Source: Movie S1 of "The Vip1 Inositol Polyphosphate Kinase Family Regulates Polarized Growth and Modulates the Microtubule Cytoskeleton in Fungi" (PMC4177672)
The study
The authors examine the Vip1 family of inositol polyphosphate kinases in three fungi (Schizosaccharomyces pombe, Aspergillus nidulans and Ustilago maydis), asking what these enzymes do in cell growth and in the microtubule cytoskeleton. In A. nidulans the family member is called VlpA.

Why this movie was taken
It is the wild-type reference (strain SSK92, vlpA gene intact) for comparison with a vlpA-deletion strain filmed in a separate movie. Living A. nidulans hyphae express GFP-KipA (green), a kinesin that localises at growing microtubule plus-ends, from the alcA promoter. In this fungus microtubules are known to form from spindle pole bodies and from organizing centres associated with septa; neither is marked in the movie. Single panel, fluorescence microscopy, one frame every 2 s, 150 frames, about 5 min in total; a clock is printed at lower left. Scale bar 10 µm.

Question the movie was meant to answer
In wild-type hyphae, where do GFP-KipA signals appear, how do they move, and how often do new ones arise over 5 min?

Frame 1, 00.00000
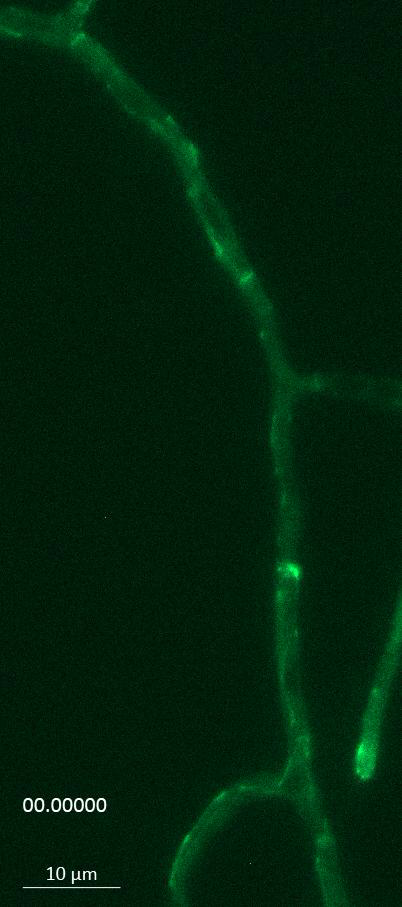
These hyphae are branched tubes of cytoplasm, divided by septa and extended at their tips, with microtubules running lengthwise as tracks for transport and polarity. GFP-KipA is a kinesin that walks toward microtubule plus-ends and rides there while they grow, so a moving spot should report a growing end, and its starting point hints at where that microtubule formed or resumed growth. In other work on this fungus, plus-ends in the tip compartment mostly grow toward the apex, where KipA helps position cell-end markers and keep growth straight. With VlpA present, this movie sets the normal pattern of where signals arise, how they travel and how often, against which the deletion strain will be judged.

At time zero, KipA is already unevenly distributed over a diffuse cytoplasmic pool. Short streaks and spots lie along the hyphae, often near the cortex, and are probably plus-ends or KipA along microtubules. The strongest signal in the main hypha is a compact patch spanning much of its width, with a smaller one farther along; both are probably at septa, though no septal marker confirms this. The neighbouring hypha concentrates KipA in its rounded tip, as expected if plus-ends converge there. A single frame cannot show which signals are moving, or in which direction.

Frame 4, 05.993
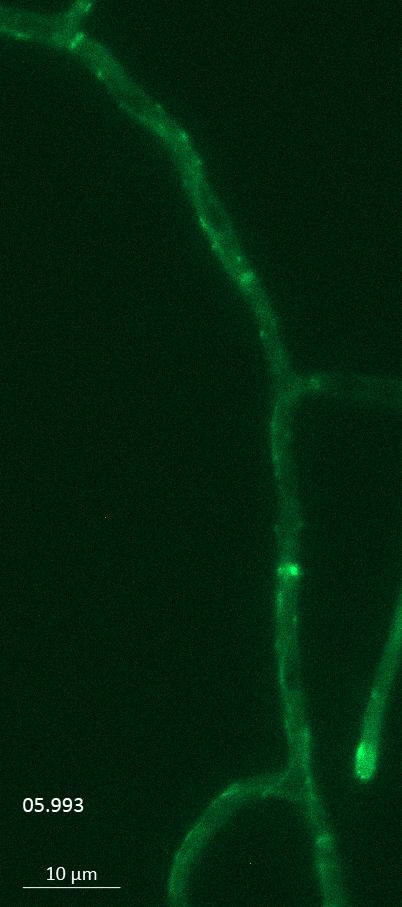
KipA is turning over quickly along the tracks while its fixed accumulations stay in place, which separates two populations. In the upper compartment of the main hypha, the longer streaks seen at the start have given way to a different set of small cortical spots within 6 s. This fits plus-ends growing, pausing or losing KipA, although spots moving in and out of focus would look similar. They are too crowded to follow individually, so I would not yet assign a direction or count new ones.

The two compact patches hold their positions, which strengthens the septal reading; the brightest changes shape slightly, as if KipA is exchanging there. A third band, lying across the hypha near the upper branch point, has become clearer and may be another septum. Faint spots now lie at the cortex a few micrometres from the brightest patch, but their origin is not visible. The neighbouring tip keeps its KipA, so that pool is steadily maintained over these seconds.

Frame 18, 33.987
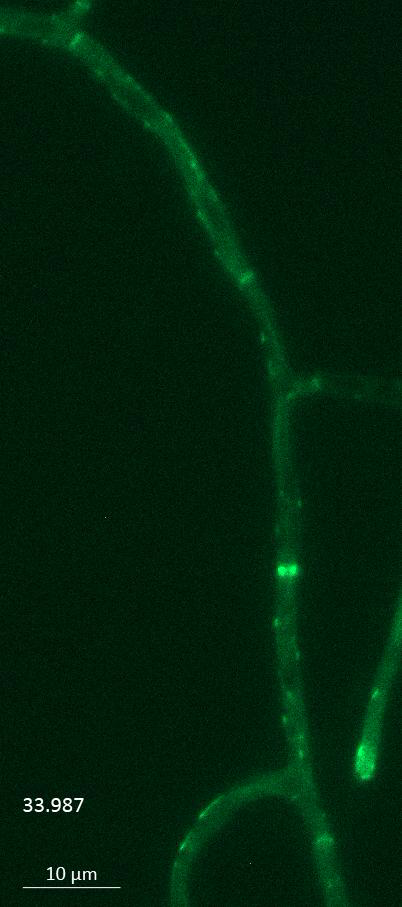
Growing microtubule ends now run both toward and away from the brightest septum. On one flank, KipA that already lay 2–3 µm below the septum brightens by clock 12 s and separates into two by 24 s. One part moves back and merges with the patch by 28 s, while the other travels from about 3 to 5.5 µm away by 34 s, at 0.23 µm/s, a plausible rate for microtubule growth. On the opposite flank, a spot about 3 µm away at 20–24 s also reaches the patch by about 28 s. The patch brightens meanwhile, as if arriving ends deliver KipA. Septal organizing centres may have produced the outgoing end, but its start at the septum is not visible. From the septum's upper side, another end approaches along the cortex at about 0.2 µm/s.

The patch itself resolves into two spots across the hypha, about 1.2 µm apart, which strengthens the septal reading. In the lower side branch, KipA streaks move away from the junction along both sides at 0.25–0.3 µm/s, so plus-ends there point outward. In the neighbouring hypha, a brightening spot behind the tip stays put, so it is not behaving like a growing end.

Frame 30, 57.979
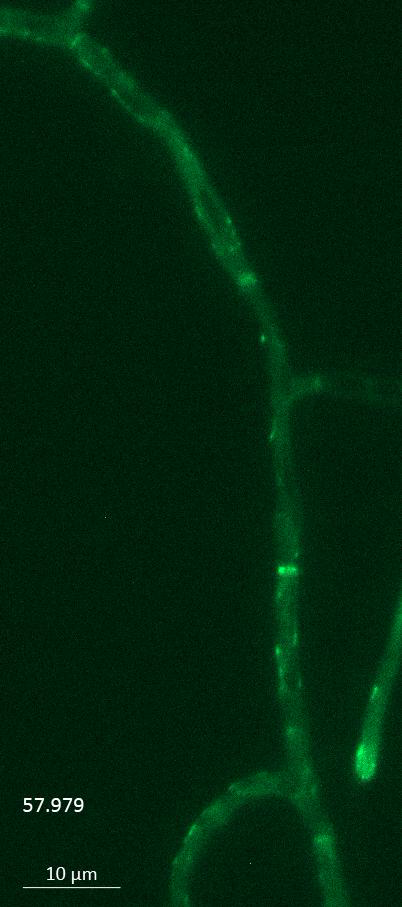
The brightest septum now sends out a growing microtubule end that can be followed. A KipA spot first shows within about 1 µm of the septum at 40–42 s and lies about 7 µm away by 58 s, averaging roughly 0.35 µm/s. Two earlier spots, one on each flank, advance about 3 µm in the same direction over 24 s, more slowly and unevenly, as if growth pauses. KipA spots farther ahead reach the branch junction and fade by 46 s, probably through catastrophe, KipA release or loss of focus. Near the end, another spot shows about 2 µm below the septum on the other flank, and a farther one heads toward the septum. From about 42 s an end also moves away on the septum's upper side, while another there keeps approaching. Nucleation at the septum fits the departures, though ends passing through its pore or resuming growth remain possible.

In the lower side branch, microtubules are of mixed polarity. On the inner side, one KipA spot moves about 3–4 µm out from the junction between 42 and 56 s while another, farther out, moves toward it at a similar 0.26 µm/s. On the outer cortex, a bright outgoing spot stalls about 11 µm from the junction. The septal patch and the spot behind the neighbouring tip stay fixed, although the patch dims and changes shape, consistent with continuing KipA exchange.

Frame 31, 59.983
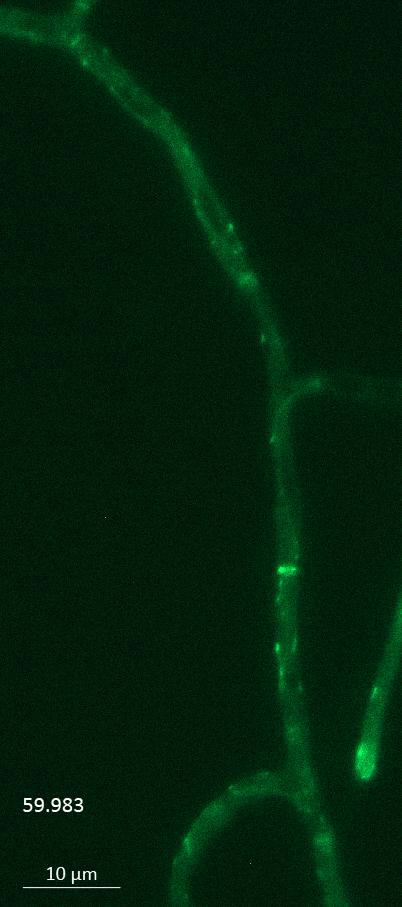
The microtubule array barely changes over these 2 s, as expected if ends grow at the roughly 0.35 µm/s of the departure just followed, which would carry them only about 0.7 µm. Below the brightest septum, the KipA spots on both flanks keep nearly the same positions, with shifts too small to separate growth from pausing. A faint spot also appears within 1.5 µm of the septum, but one frame cannot say whether it is leaving or arriving. The septal patch and the spot behind the neighbouring tip stay fixed.

The clearest difference is in the lower side branch. The bright KipA on the outer cortex, which had been parked about 11 µm from the junction for some 12 s, now lies about 1.5 µm farther out. A stalled end would hardly move that far in 2 s when growth here runs at 0.2–0.3 µm/s, so one spot has probably faded as another came into focus. KipA walking along a microtubule is the alternative.

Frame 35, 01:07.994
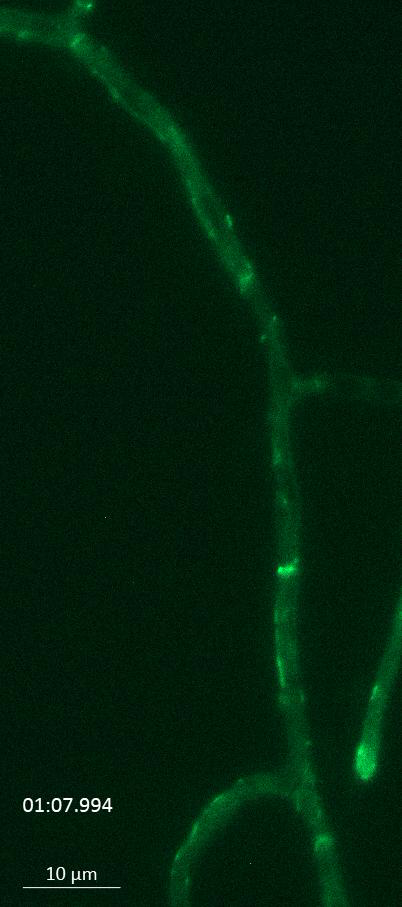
Microtubule ends pass each other below the brightest septum, so plus-ends on the same flank point both ways. The KipA spot that showed near the septum at 56 s moves from 3 to about 5 µm away by 1:08, at 0.24 µm/s, while a bright spot ahead of it turns out to be heading toward the septum, closing from 8 to below 7 µm. On the opposite flank, the earlier departing end reaches about 9 µm and is lost. Farther along, KipA draws out into a streak 9–12 µm away, probably on paused or bundled microtubules.

On the septum's other side, a KipA spot travels about 2 µm toward it, at roughly 0.2 µm/s, and merges with the patch. Ends therefore reach this septum from above as well as below. This keeps passage through the pore open as a source of departures, although no crossing is visible.

In the lower side branch, the KipA spot nearest the junction moves outward along the outer cortex by about 1.8 µm in 8 s, near 0.2 µm/s. Farther out on the same cortex, other KipA begins moving toward the junction, again pointing to mixed polarity. The neighbouring tip retains its KipA.

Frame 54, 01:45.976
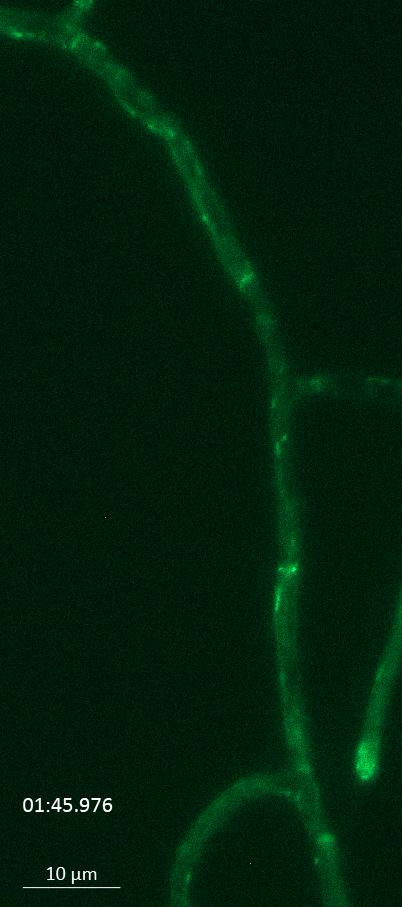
Growing microtubule ends converge on the brightest septum and a new one soon leaves it. Below the septum, an end on each flank closes from about 8 µm to within 1–2 µm by 1:30, at 0.2–0.3 µm/s. From 1:33 a KipA spot moves out along one flank, from 1 to about 3.5 µm by 1:46, at 0.2 µm/s, while the septal patch dims somewhat. Farther along, KipA probably advances about 4 µm toward the branch junction. On the upper side, one end leaves from within about 2.5 µm at 1:18 while another approaches, both at 0.24 µm/s.

The smaller accumulation has sharpened into a thin transverse band, as expected of a septum. On its upper side, a KipA spot recedes along the cortex from about 7 to 12 µm away by 1:34, at 0.21 µm/s. On the lower side, another approaches at 0.25 µm/s and reaches the septum by 1:28. Plus-ends on both sides thus point the same way, fitting passage through the pore as well as nucleation; neither origin nor crossing is visible.

In the side branch, KipA on the outer cortex moves steadily toward the junction at 0.19 µm/s, confirming mixed polarity. The neighbouring tip keeps its KipA, but the spot behind it shifts about 1.5 µm away from the apex between 1:10 and 1:24, so it is not permanently anchored.

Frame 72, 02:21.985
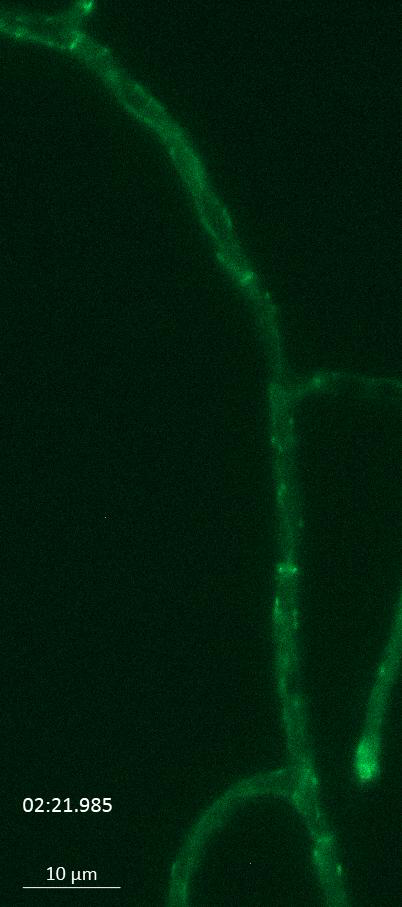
Microtubule ends meet head-on below the brightest septum, which explains why KipA lingers there. The end that left at 1:33 stalls about 4 µm away until about 2:00. At 2:02 a new one leaves along the same flank, covering 1 to 4 µm by 2:14 at 0.3 µm/s, and meets an end coming the other way, which has closed from about 9 µm since 1:56 at 0.22 µm/s. On the opposite flank, a spot appears about 3 µm from the septum at 2:12 and moves outward at 0.28 µm/s, while another approaches past it. The septal patch dims by about a quarter by 2:22. Farther along, fainter KipA spots probably advance about 3 µm toward and past the junction between 1:58 and 2:16.

In the lower side branch, KipA moving toward the junction reaches it at about 2:04 and probably crosses into the main hypha by 2:22, while another spot moves outward from 2:04. Beyond the branch junction, KipA marks another fixed transverse band, probably a septum, and an end approaches it from the far side at 0.26 µm/s, arriving by 2:16.

In the upper compartment, KipA lines bow around lens-shaped dark areas, probably microtubules passing nuclei or vacuoles. The neighbouring tip keeps its KipA, and the spot behind it shifts back again, to about 12 µm from the apex by 1:52.

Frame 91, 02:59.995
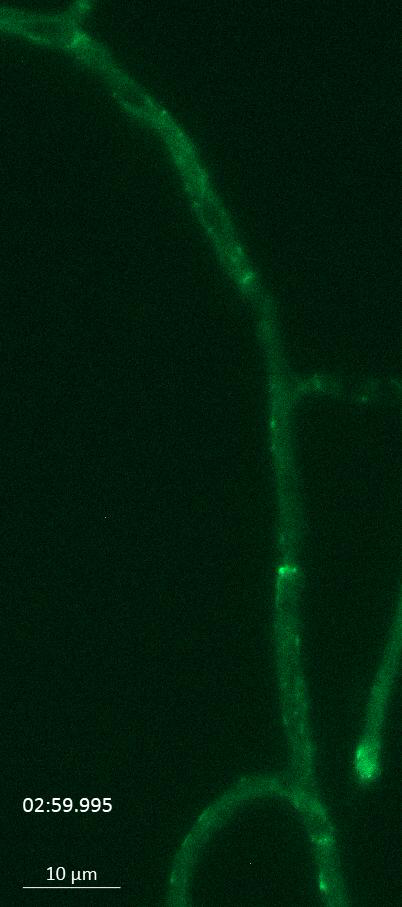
Microtubule ends now grow mainly toward the brightest septum from below. On one flank, KipA closes slowly from about 3.5 to 1 µm by 2:54, at 0.07 µm/s, stretching almost to the septum; a slow end, or KipA redistributing along a bundle, would look the same. On the opposite flank, the outgoing spot fades about 9 µm away, and an incoming one follows, closing from about 12 to 7 µm by 3:00 at a steady 0.2 µm/s. No new departure is evident. The patch falls to roughly half its early brightness near 2:30 and recovers a little by 3:00.

Farther along the first flank, a KipA spot probably advances about 4 µm toward the junction from 2:40 to 3:00, near 0.2 µm/s. On the septum's upper side, spots become sparse within about 10 µm by 2:48, so fewer growing ends are detectable there, through catastrophe, KipA loss or defocus.

The lower septum, beyond the branch junction, now yields a clear departure. A KipA spot shows at the band at 2:42 and moves straight away from it, reaching about 4 µm beyond by 3:00 at 0.24 µm/s. Nucleation or passage through the pore could both produce it. The neighbouring tip keeps its KipA, while the spot behind it fades.

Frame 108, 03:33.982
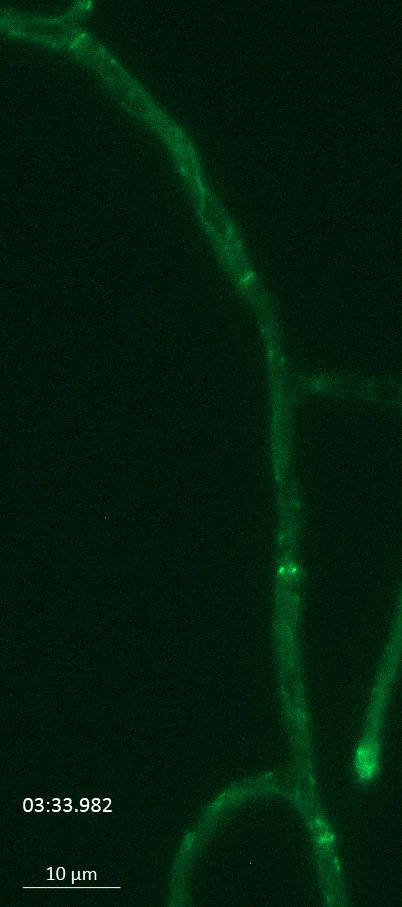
Growing microtubule ends now reach the lower septum from both sides, giving that accumulation a visible supply of KipA. One end comes down on one flank, closing the last 3 µm between 2:58 and 3:18, while another returns from the far side along the opposite flank and merges at about 3:14; the band brightens. From 3:20 a spot leaves on the far side, on the same flank as the first arrival, and lies about 3 µm beyond by 3:34, at 0.22 µm/s. This could be the same end passing through the pore, though no crossing is resolved. A further end passes the branch junction at 0.24 µm/s and sits just ahead of the septum by 3:34.

Below the brightest septum, ends keep arriving. One closes from about 7 µm at 3:00 to 1 µm by 3:26, and another follows along the same flank from about 8 µm at 3:10 to 2 µm by 3:34, near 0.25 µm/s. The patch again resolves into two spots and brightens slightly. Above it, a spot about 12 µm away pauses until about 3:20, then moves toward the septum.

In the lower side branch, a KipA streak brightens in place until 3:16, probably a paused end. In the upper compartment, an end runs upward, away from the smaller septum, at 0.22 µm/s. The neighbouring tip keeps its KipA.

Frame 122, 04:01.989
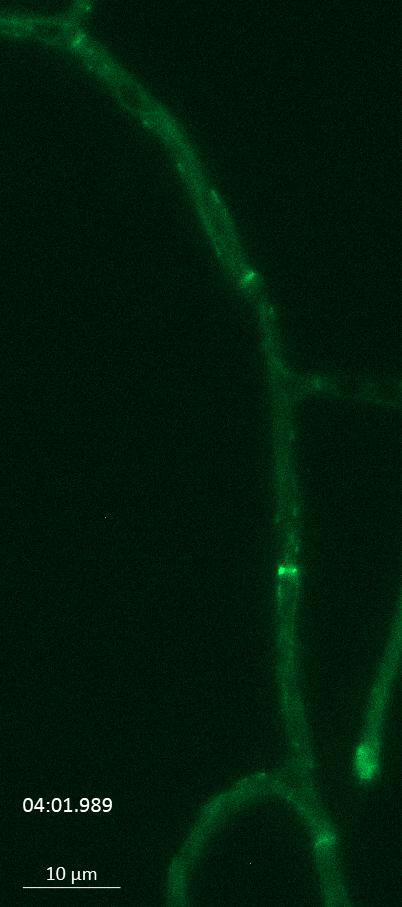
Growing microtubule ends stream toward the brightest septum from both sides. Below it, at least three more KipA spots close in by 4:02, two along one flank from about 8–9 µm and one along the other from about 6 to 1–2 µm, all near 0.25 µm/s, with another following. On the upper side, one end closes from about 9.5 to 5 µm and a second from about 7 to 3 µm, at 0.15–0.2 µm/s. The septal patch brightens by about a fifth and becomes a nearly continuous band, probably fed by these arrivals. No end is seen leaving on the lower side.

At the lower septum, traffic continues rather than ending. The spot that had left on the far side grows on and leaves view by about 3:44, while other ends reach the band from beyond at about 3:38 and 4:00. From the junction side, one end advances about 7 µm and reaches the septum by 3:54, at 0.26 µm/s. By 4:02 the septum is a thin, clean band.

In the upper compartment, KipA lines bow around dark ovals, again probably nuclei or vacuoles, while growing ends run upward past them. The neighbouring tip keeps its pool.

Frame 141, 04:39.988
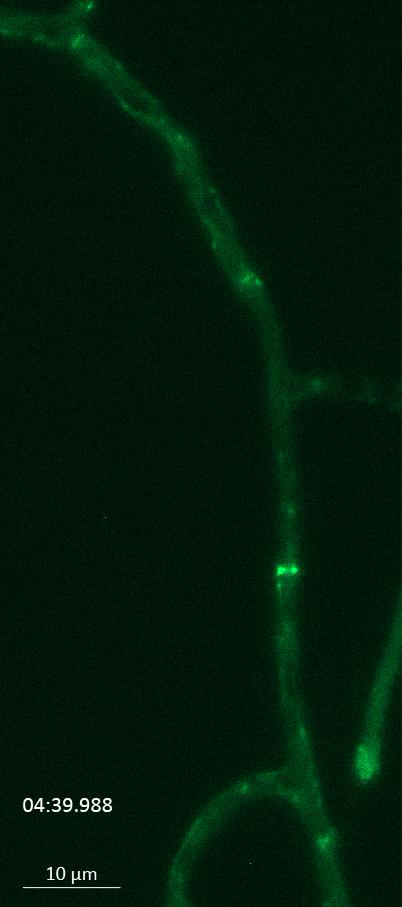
Microtubule ends below the brightest septum still grow toward it, while ends on its upper side now leave. One KipA spot along a lower flank closes from about 12 to 9 µm away between 4:10 and 4:28 and remains faintly visible still closer by 4:40. On the opposite flank, a streak starting near the lower branch junction advances about 6 µm in the same direction by 4:40. Both average 0.2 µm/s, matching earlier growth. A spot beside the septum also shifts from about 3 to 1.6 µm away over the last 6 s.

Above the septum, one KipA spot recedes from about 3.5 to 7 µm between 4:02 and 4:18 and another from about 2.5 to 5 µm between 4:18 and 4:36, while a third approaches from about 11 to 6.5 µm. Much of the traffic on both sides therefore now runs upward. Departures above could be arrivals that passed through the pore or new growth at the septum; no crossing is visible.

An end that had paused about 4 µm below the smaller septum resumes at about 4:22 and closes to roughly 1 µm by 4:34. In the upper compartment, two ends run steadily away from that septum, past the dark ovals, at about 0.2 µm/s. The septal patch ends as two spots again, while the neighbouring tip keeps its KipA.

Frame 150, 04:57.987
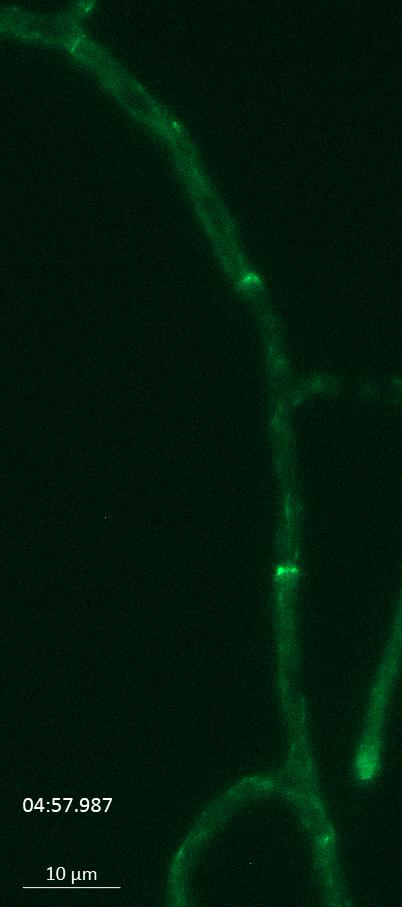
Microtubule ends keep growing toward the brightest septum from below, while above it one leaves and one arrives. Below, the KipA streak near the lower branch junction advances about 3 µm farther toward the septum at 0.2 µm/s, then fades near 4:58, probably through catastrophe, KipA release or defocus. The spot that was 1.6 µm away merges with the patch within a few seconds, as expected of an arriving end, and another closes to about 3 µm. On the upper side, a KipA spot appears about 2.5 µm away at 4:42 and recedes to about 6 µm by 4:58, at 0.23 µm/s, while a second closes from about 3 to 1.5 µm in the last 6 s.

The smaller septum brightens by about a third after an end reached it from below, as if that end delivered KipA. In the lower side branch, KipA creeps about 1.5 µm toward the junction and then becomes diffuse, again supporting mixed polarity. The neighbouring tip keeps its pool.

Over 5 min, these wild-type hyphae show ends moving in both directions, mostly at 0.2–0.3 µm/s. About a dozen tracks first show within roughly 3 µm of the brightest septum and leave it on one side or the other. Whether they were nucleated there, passed through the pore or resumed growth remains unresolved.

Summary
Microtubules serve as tracks through these septate hyphae, and GFP-KipA marks many of their growing ends over a diffuse cytoplasmic pool. KipA divides into two populations. Accumulations at probable septa and in the neighbouring tip persist for all 5 min, while cortical spots and streaks travel along the hypha, mostly at 0.2–0.3 µm/s, consistent with microtubule growth.

Around the brightest septum, ends run both ways throughout, but the balance reverses. Below it, outward growth dominates early, with departures at about 0:40, 0:56, 1:33, 2:02 and 2:12, although ends also arrive by 0:28 and 1:30. After about 2:20 no departure is seen there, and at least eight ends arrive. Above it, ends come and go at first; from 4:02 three leave in succession while a few still approach. The lower septum receives ends from both sides and sends them out from 2:42. In the compartment above the smaller septum, most traceable ends run away from that septum. The lower side branch carries both directions from the first minute, so microtubules in these mature compartments are of mixed polarity.

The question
The movie answers most of it. Signals appear along the cortex, often within a few micrometres of septa, with stable KipA at septa and one tip. They move lengthwise in both directions, pause, and disappear at septa or along the way. The best evidence is 0:40–1:02 (departure), 1:02–2:04 (inward run in the side branch), 2:28–3:26 (approach to the brightest septum) and 2:42–3:00 (departure from the lower septum).

For frequency, about a dozen tracks first show within roughly 3 µm of the brightest septum and leave it in 5 min, six below and six above, or about two per minute. This counts newly visible ends near one septum, not nucleation: some may have passed through the pore or resumed growth, and faint or defocused ones are missed. Septal pores are reported organizing sites in this fungus (PMC10823093), so nucleation there is plausible but unproven here. Spindle pole bodies are unmarked. The deletion strain also shows cortical spots, septal bands and a bright tip, so any difference would lie in number or movement.

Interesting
1. *Septal KipA seems to follow arrivals.* The brightest patch, often two spots about 1.2 µm apart, falls to about half near 2:30, then recovers as ends stream in. The smaller septum brightens by a third after an end reaches it. The brightness changes are clear and the link is moderate; focus could contribute. Test with photobleaching recovery, optical sections and a septal marker.

2. *Traffic reverses on both sides of the brightest septum.* Growth below shifts from mainly away to mainly toward it, while departures above cluster after 4:02. The polarity of the array may turn over within minutes, perhaps through ends crossing the pore. At the lower septum an end arrives at 3:18 and one leaves on the far side at 3:20. The reversal is fairly sure for this septum, its generality and cause are not. Test with kymographs from many septa, with an EB1-family marker, tubulin and a pore marker.

3. *The neighbouring tip keeps KipA without visible extension.* Its apex advances less than 0.3 µm in 5 min. KipA retention may not require rapid growth, or imaging may have slowed the hypha. The lack of extension is fairly sure, the cause is not. Test with longer, lower-light imaging that measures extension and tip KipA together, with brief microtubule depolymerization to ask whether retention needs tracks.

